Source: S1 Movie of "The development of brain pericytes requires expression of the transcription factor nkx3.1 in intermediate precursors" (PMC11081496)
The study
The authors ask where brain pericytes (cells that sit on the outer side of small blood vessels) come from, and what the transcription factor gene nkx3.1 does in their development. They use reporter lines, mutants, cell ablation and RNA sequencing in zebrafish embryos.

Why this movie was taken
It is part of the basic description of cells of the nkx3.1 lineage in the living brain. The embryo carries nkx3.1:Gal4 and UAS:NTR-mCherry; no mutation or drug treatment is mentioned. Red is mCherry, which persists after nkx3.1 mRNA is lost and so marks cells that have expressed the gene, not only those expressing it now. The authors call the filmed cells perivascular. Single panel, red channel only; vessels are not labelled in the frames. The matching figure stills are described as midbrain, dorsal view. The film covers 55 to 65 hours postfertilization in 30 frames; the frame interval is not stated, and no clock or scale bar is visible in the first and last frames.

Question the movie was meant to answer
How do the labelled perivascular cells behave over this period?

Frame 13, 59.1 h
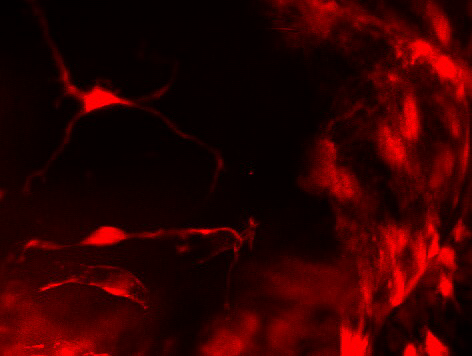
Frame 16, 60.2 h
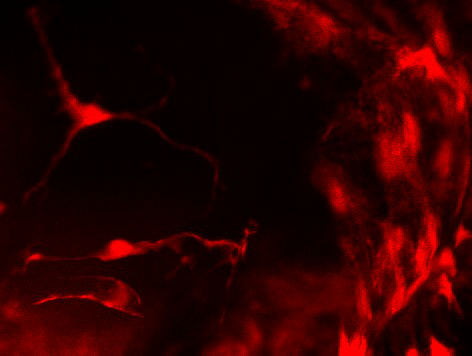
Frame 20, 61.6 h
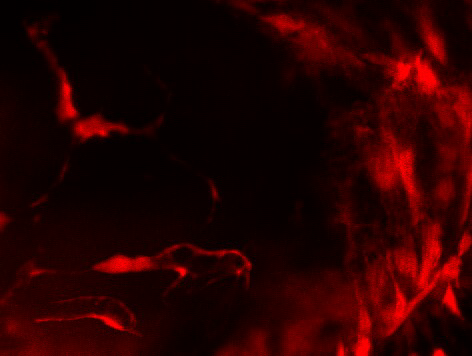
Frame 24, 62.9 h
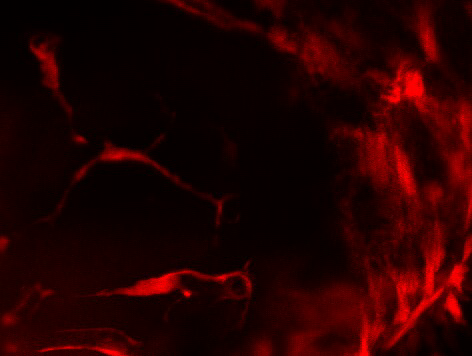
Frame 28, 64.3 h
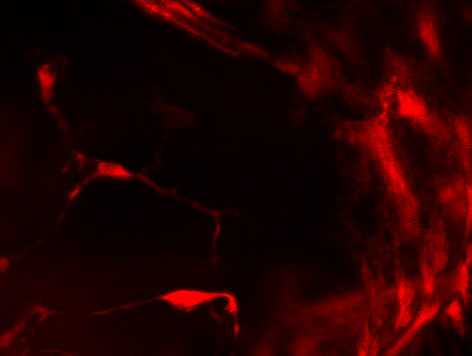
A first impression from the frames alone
Processes survive mitosis as thin strands, with a bright distal pool left near the bend. Seen: at 61.2 h the soma is bright and rounded and the proximal processes almost empty, but an isolated segment near the bend stays bright, also at 61.6 h. By 61.9 h label again runs continuously along the same paths. Inference: distal adhesions may hold cytoplasm and membrane in place so that vessel coverage is not lost during division, and the daughter re-spreads along retained tracks. Focus could exaggerate the emptying and refilling.

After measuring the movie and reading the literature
Vessel-hugging cell keeps arm remnants while dividing
In one of two dividing pericyte-like cells filmed in a living zebrafish brain, the long arms drained to faint beads for one or two frames with a bright bead left at a far bend, then refilled along the same paths, although whether an unbroken thread joined the beads could not be seen.

What could not be shown comes first. Emptied arms with a bright distal bead occur in 1 of 2 dividing cells here, and there is no other movie. The tests of mechanism (membrane reporter, vessel and adhesion labels, fast imaging, bleaching) cannot be run on these frames.

Pericyte precursors crawl along brain vessels with long arms and must also divide. If arms were withdrawn, the vessel might lose cover for a time.

In the first cell the arms are continuous until 60.9 h. At 61.2 h the soma is compact, with saturated area up from 115 to 286 pixels, and the arms are dim or broken into beads. At 61.6 h there are two bodies; the long right-hand arm is still nearly empty, with a bright segment at its bend. At 61.9 h it is full again on the same path.

Between fork and bend the arm falls to 5.4 and 6.4 grey levels, against 2-3 in empty tissue, and returns to 27 and 36. A second trace finds this in 2 of 25 frames; more than half the arm is then near background, and none in the other 23. The lower arm falls from 44 to 14 and recovers. The neighbouring cell's brightness and sharpness hardly change, so focus is a poor explanation.

Several measurements cut against a grander reading. The right-hand and upper arms reach zero in places at 61.2 h, so an unbroken thread is not shown; only the lower strand is mostly visible. The bend jumps from 54 to 133, but was equally bright at 56.7 h. The arm had been fading for hours. The side arm is too dim to judge. The second cell's left arm dips only to 31 and never reaches background, and its right bridge stays bright; its short descending arm is beaded, but was also broken before division.

My explanation, at about 70%, is that contents drain into the rounding soma while attached remnants persist and are refilled. Breakage followed by regrowth along the vessel remains possible. Adhesion at the bend and preserved vessel coverage are untested.

The paper says only that these cells migrate and proliferate. Its Fig 1L shows the faded arm and isolated bend without comment.

The nearest paper reports that elongated zebrafish endothelial and other mesenchymal-like cells keep processes through mitosis; cultured cells respread along retraction fibres. Zebrafish brain mural cells form nodes in their processes and often divide while moving to them. What is left is one clear example in a pericyte-like cell: a new case of a known kind.

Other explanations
1. Arm broken or withdrawn between beads, then reconnected or regrown along the vessel within one frame: about 20% (raised). For: zero-level gaps in the favoured and upper arms. Against: beads on the path, mostly visible lower strand, same path after. Regrowth along the same vessel would look identical. Withdrawal of the whole arm is contradicted by the bend segment staying in place.
2. Focus, drift or gain artefact: under 5%. Neighbour brightness and sharpness flat; only 2 of 25 frames affected and they match division. A local depth change of this cell is not strictly excluded from a single-plane or projected file.
3. Bend segment belongs to another cell: about 5%. A faint body touches this arm's tip in frames 2-10, but it lies below the bend and is gone by about frame 12; the bend is continuous with the arm before and after.
4. Ordinary interphase swelling made conspicuous because its neighbour dims: partly true. The bend was as bright in frames 6 and 8-12; but it rises from 54 to 133 between frames 18 and 19, so dimming alone is insufficient.

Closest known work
Nearest: PMC7619237 (opened in passages), 'isomorphic' division: elongated zebrafish tip endothelial cells and other mesenchymal-like cells keep interphase shape, membrane processes and filopodia through mitosis. Same: processes persist in a motile elongated cell in zebrafish. Differs: cell type; here the soma compacts and cytosol drains with beads. Keyword search gave no passage on pericytes or mural cells. What is left as new: one pericyte-like cell showing arm emptying, a distal bead and refilling.
PMC7614879 (opened in passages): cultured cells stay attached by retraction fibres, a memory of shape that guides respreading. Same logic; culture, no long arms or distal pool.
PMC4610218 (opened in passages): zebrafish tip endothelial cell bodies round in mitosis while front filopodia dynamics hardly change.
PMC8537713 (opened in passages; review): zebrafish brain mural cells form node-like scaffolds in extending processes, shift cell bodies to them, and often divide while doing so, expanding coverage. Closest for cell type; no process emptying in mitosis found.
PMC7822038 (opened in passages; review): radial glia basal process goes to one daughter and bears swellings.
PMC7644104 (opened in passages): same reporter; divisions and process growth, nothing found on processes in mitosis.
The primary mural-cell imaging paper was not found; one guessed id was unrelated. Absence claims are limited to passages read.

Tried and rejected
Focus, gain and bleaching. Another cell at the bend. First automatic tracing misrouted in frame 19; replaced by ridge tracing with empty-tissue controls and repeated with new polylines over frames 1-25. Second cell as a replicate: an earlier fixed-box readout was confounded by drift; retraced with moving paths, no repeat. My earlier emphasis on the bend brightening as special was dropped because frame 6 is equally bright. Glia literature gave no usable hit.

